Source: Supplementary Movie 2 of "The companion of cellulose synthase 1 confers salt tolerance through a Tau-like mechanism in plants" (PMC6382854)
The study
CC1 was already known to bind microtubules and to be part of the cellulose synthase complex, which makes cellulose at the plasma membrane. The authors study how the N-terminal part of CC1 engages microtubules, using purified proteins and living Arabidopsis thaliana seedlings.

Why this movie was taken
To compare normal CC1 with a version in which two neighbouring tyrosines (residues 26 and 27) are changed to alanine (CC1YYAA). Each is fused to GFP and expressed in the cc1cc2 double mutant. Left panel: GFP-CC1; right panel: GFP-CC1YYAA. Grey signal is GFP fluorescence; microtubules and cellulose synthase are not separately labelled here. Cells are in dark-grown hypocotyls, filmed by spinning-disc confocal microscopy. The movie is probably without added salt, but its description does not say so. The printed clock runs from 0 to 291 s over 98 frames, about 3 s apart. Scale bars 5 µm.

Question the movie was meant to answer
Where is the GFP signal in each panel, what form does it take, and how does it behave over time in the two versions?

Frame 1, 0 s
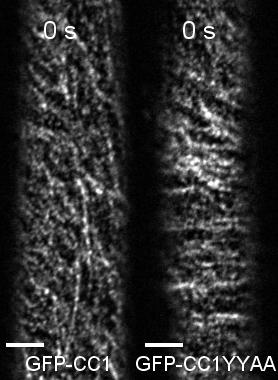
In these elongating hypocotyl cells, cellulose synthase complexes sit in the plasma membrane and extrude glucan chains into the wall. In other work, synthesis itself pushes the complexes through the membrane at roughly 0.2–0.35 µm per minute, while cortical microtubules just beneath steer them. CC1 spans the membrane as part of the complex, and its cytosolic N-terminus binds microtubules, so it can couple the moving enzyme to its track. Changing tyrosines 26 and 27 to alanine tests whether these residues matter for that contact, with little native CC1/CC2 to compensate.

At the start, both proteins reach the cell cortex. GFP-CC1 forms dense small foci, probably membrane complexes, some lined up in beaded oblique to near-lengthwise rows, as expected if microtubules guide them. GFP-CC1YYAA also has foci, but much of its signal lies in continuous-looking streaks, mostly across the cell and oblique toward one end. The mutant therefore has not lost linear organization; it may be coating microtubules directly, or its foci may simply be crowded along them. The different orientations could reflect each cell's own microtubule array rather than the mutation. A still cannot separate these; whether foci travel along the lines or the lines themselves grow and shrink should.

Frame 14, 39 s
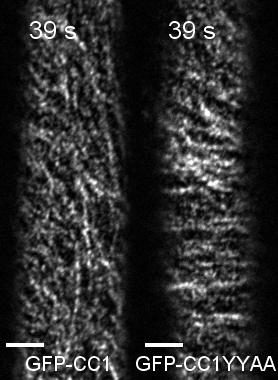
Both proteins are already travelling along the cortex, as expected of complexes pushed by cellulose synthesis. Followed one by one over these 39 s, GFP-CC1 foci move at a median of about 0.28 µm per minute and GFP-CC1YYAA foci at about 0.19 µm per minute. In each cell roughly equal numbers go each way, mostly near-lengthwise or oblique in the normal cell and more across the cell in the mutant. This carries them less than 0.2 µm, under a focus width, so the rows themselves look little changed. In the GFP-CC1 cell one oblique row near the lower flank trades a single dominant focus for several more even beads, and the lower part of the long, near-lengthwise row fades; passing foci and small brightness changes could both contribute.

The main GFP-CC1YYAA streaks keep their positions and nearly their lengths. In other work growing microtubule ends advance by micrometres per minute, and no streak end does so here. Because foci move within them, the streaks are better read as crowded complexes on persistent guides than as a static coat on microtubules.

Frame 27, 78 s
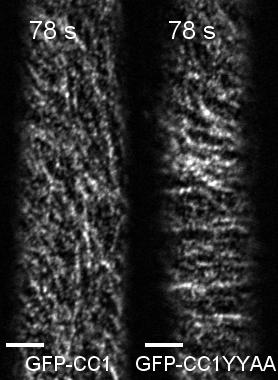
Travelling complexes keep reshaping what is loaded along the cortical tracks, while most tracks stay recognizable. Over these 39 s foci move at medians of about 0.27 µm per minute in the GFP-CC1 cell and 0.18 in the GFP-CC1YYAA cell, again both ways. In the GFP-CC1 cell, the upper part of the central oblique row loses signal while its middle stays bright. The long near-lengthwise row beside it brightens in its upper stretch and keeps dimming lower down, where it can still be followed; complexes moving along a lasting guide could do this, though loss of part of the guide is not excluded. A thin, curved line near the facing flank becomes clearer and more continuous; complexes may be filling in along a microtubule, or it may be coming into focus.

The GFP-CC1YYAA streaks keep their positions and nearly their lengths, including the two strong transverse ones near the lower end, and foci move along both of these. Persistence of a streak over 78 s therefore reports a stable guide, not CC1YYAA that stays put.

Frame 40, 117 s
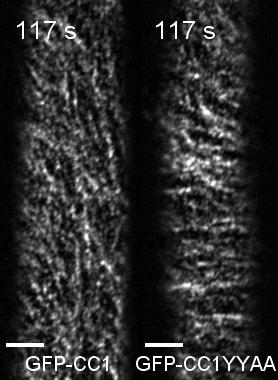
Individual CC1 foci can now be followed far enough to show steady, directed travel. On the oblique side branch near the facing flank of the GFP-CC1 cell, the leading bright bead has advanced continuously toward the lower end at about 0.4 µm per minute since the start, roughly 0.8 µm in all. A neighbour merely brightening would not leave such an unbroken path; a second bead does brighten behind it. Around 100–117 s a thin diagonal line also links this branch to the central row. The long near-lengthwise line becomes smoother through its middle while its lowest stretch becomes hard to follow. The thin flank line persists, so transient focus drift is a weaker explanation for it. Smooth lines here mean that a continuous appearance is not unique to the mutant.

The main GFP-CC1YYAA streaks keep their positions while foci move along them at a median of about 0.19 µm per minute. Between two mid-cell streaks the narrow gap has darkened markedly, mostly after about 60 s; something lying against the cortex may be excluding signal there.

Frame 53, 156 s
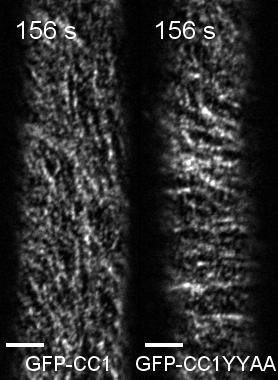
In the GFP-CC1 cell, lines are lost and re-angled while foci keep travelling along them. The thin line near the facing flank loses roughly its upper half, fading progressively from about 125 to 155 s while its lower end stays in place. In other work a shortening microtubule would cover these 1–2 µm within seconds, so gradual release of CC1 or the curved cortex slipping out of focus fits better, though neither can be shown here. On the side branch the trailing bead fades and the leading one continues its steady advance. In the upper half of the cell the lines have steepened on average from about 28° to 13° off the long axis since the start. A reorienting microtubule array is a plausible cause; blue light turns arrays lengthwise in dark-grown seedlings (PMC10756542), and GFP excitation could act in that way.

The mutant's streaks again keep their positions, but its foci move both ways at about 0.17 µm per minute, so the steadier picture does not mean that the protein is retained in place. On the upper strong transverse streak a bright patch starts to enlarge as neighbouring foci move toward it.

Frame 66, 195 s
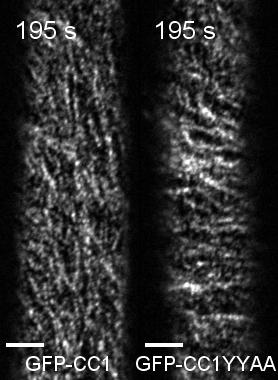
CC1 complexes continue to travel and re-space along the tracks of the GFP-CC1 cell, at a median of about 0.30 µm per minute. Along the oblique side branch a thin continuous link between the central bright focus and the beaded row nearer the flank shows again at about 168–183 s. The average signal along this stretch hardly rises, so foci already there have probably become more evenly spaced, and no rapid arrival along several micrometres need be invoked. Near the opposite flank, one arm of a fork fades while the other becomes a straighter, continuous line. The thin flank line becomes more continuous in its remaining part but does not regain the upper stretch it lost. Lines in the upper cell steepen slightly further, to about 12° off the long axis.

GFP-CC1YYAA foci also keep moving, at about 0.19 µm per minute along streaks that hold their positions. The bright patch on the upper strong transverse streak reaches about 1.7 µm², as foci beside it approach at 0.15–0.2 µm per minute. Crowding of converging complexes could build it, although accumulation in a small compartment would look similar.

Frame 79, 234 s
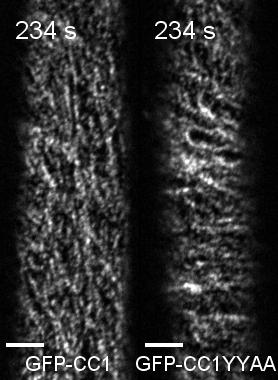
The normal CC1 cell loses and gains short stretches of its tracks as its upper array turns more lengthwise. The link along the oblique side branch stays visible until about 207 s, then thins and breaks up, leaving isolated beads; microtubule loss, CC1 release or foci moving apart could each explain this. Near the upper facing flank, two short oblique rows fragment from about 216 s. A neighbouring flank line meanwhile fills in over most of its length, and a short spur appears at its top. Upper-cell lines now average about 8° off the long axis, so signal is shifting from oblique to near-lengthwise guides.

The mutant's foci still travel, at about 0.2 µm per minute, along streaks that mostly stay in place. The far half of the upper strong transverse streak dims and becomes beaded beside the persistent bright patch. Two mid-cell streaks now curve together around the dark gap between them, closing a rounded outline at one end. An organelle pressing on the cortex could displace them, but some signal may instead be cytoplasmic, so not every mutant streak need mark a microtubule.

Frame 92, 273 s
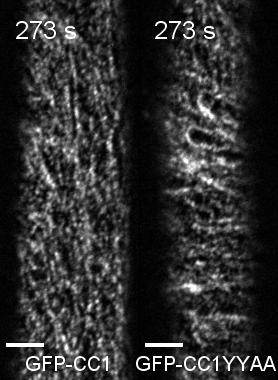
In the lower half of the GFP-CC1 cell, linear organization weakens gradually. The mid-cell oblique row and neighbouring near-lengthwise stretches lose contrast over tens of seconds and look more like scattered foci around small dark gaps. Average brightness and sharpness there hardly change, which argues against a general focus shift; foci leaving shared guides, loss of some guides or organelles beneath the cortex remain possible. In the upper half, one of the paired near-lengthwise lines brightens and extends while its partner shortens, and the filled-in line near the facing flank stays continuous, so normal CC1 still marks some guides. Although dense, the foci can be followed: many tracked for at least 180 s have travelled about 1 µm, at roughly 0.3 µm per minute.

GFP-CC1YYAA foci behave alike, travelling about 0.7 µm over comparable times at roughly 0.2 µm per minute. The upper strong transverse streak keeps dimming beyond its bright patch, while most others hold their positions. Signal also outlines a rounded area below the lowest transverse streak and curls further around an upper gap, which strengthens the possibility that some mutant protein lies in cytoplasm around organelles.

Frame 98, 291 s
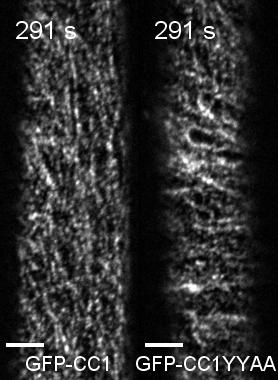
The GFP-CC1 cell partly regains linear organization in its lower half. The lowest oblique row sharpens into a thin, nearly continuous line running into its bright terminal foci, and a short near-lengthwise beaded row becomes clearer mid-cell, mostly after about 282 s. Complexes move only about 0.1 µm in these 18 s, so small re-spacings of foci, CC1 rebinding or a slight local focus change could produce this. It argues against wholesale microtubule loss as the reason for the earlier weakening, especially as some round dark gaps remain, perhaps organelles below. In the upper half, one of the paired lines stays strong while its partner is short and weaker.

Most GFP-CC1YYAA streaks hold their positions to the end, the bright patch persists, and the rounded outline below the lowest streak is less closed, so that sign of an organelle is weaker.

Over 291 s, both proteins form foci that migrate along lines at the cortex in both directions, at about 0.3 µm per minute for normal CC1 and 0.2 for the mutant. The tyrosine change therefore does not abolish migration. With one cell each, the speed difference cannot be assigned to it, and without a microtubule label neither can any change in binding.

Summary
In other work, cellulose synthase complexes move through the plasma membrane as they make cellulose, while cortical microtubules guide them; CC1 links the two. Here both versions of CC1 reach the cortex as foci that travel along lines in both directions throughout. Foci followed for at least 180 s move at a median of about 0.29 µm per minute for normal CC1 and 0.20 for CC1YYAA, with net travel of about 1.0 and 0.7 µm. These are speeds expected of cellulose synthesis, so both proteins probably ride in active complexes.

Normal CC1's rows also rearrange. The long near-lengthwise line in the lower cell fades from its lower end from the first minute, and the lower rows weaken at about 237–273 s and partly recover by 291 s. In the upper cell the lines turn from about 28° to 8° off the long axis, and one of two paired lines strengthens. Most CC1YYAA streaks keep their positions although foci move within them. The upper strong transverse streak develops a bright patch (117–195 s) while its far half dims, mostly after 195 s. Mid-cell, streaks come to frame an oval gap.

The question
The movie answers it for both panels. GFP-CC1 forms dense foci at the cell cortex, many in beaded oblique or near-lengthwise rows, with some smoother lines. GFP-CC1YYAA also forms foci, more crowded into mostly transverse streaks, later with curved outlines around dark gaps. In both, foci migrate steadily and both ways, so changing the two tyrosines does not stop CC1 from migrating as foci. The mutant looks steadier partly because its foci are slower and its streaks keep their axes, but one cell each cannot tie this to the mutation. Without microtubule or membrane markers, the movie cannot establish altered microtubule binding.

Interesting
First, mutant foci approach a persistent bright patch at 0.15–0.2 µm per minute while it grows from about 1.0 to 1.7 µm² (117–195 s). Converging complexes may pile up there, or CC1YYAA may sit in a small compartment. The growth is clear, its cause uncertain. Imaging with microtubule, cellulose synthase and Golgi markers, plus photobleaching of the patch, would separate these.

Second, mutant signal outlines an oval gap that darkens from about 60 s, is closed at one end by 234 s and remains at 291 s. An organelle may be pressing on the cortex, and some mutant protein may be cytoplasmic or on internal membranes. I am moderately confident of an organelle, less so of the protein's location. Z-stacks with plastid, ER and plasma membrane markers would test this.

Third, normal CC1's upper rows turn lengthwise within five minutes. In dark-grown seedlings blue light reorients cortical microtubules from transverse to lengthwise (PMC10756542), so the excitation light may have started this; a natural array rotation or cell movement could also contribute. Two-colour imaging with a microtubule marker at different light doses, in many cells matched for age and position, would distinguish these.

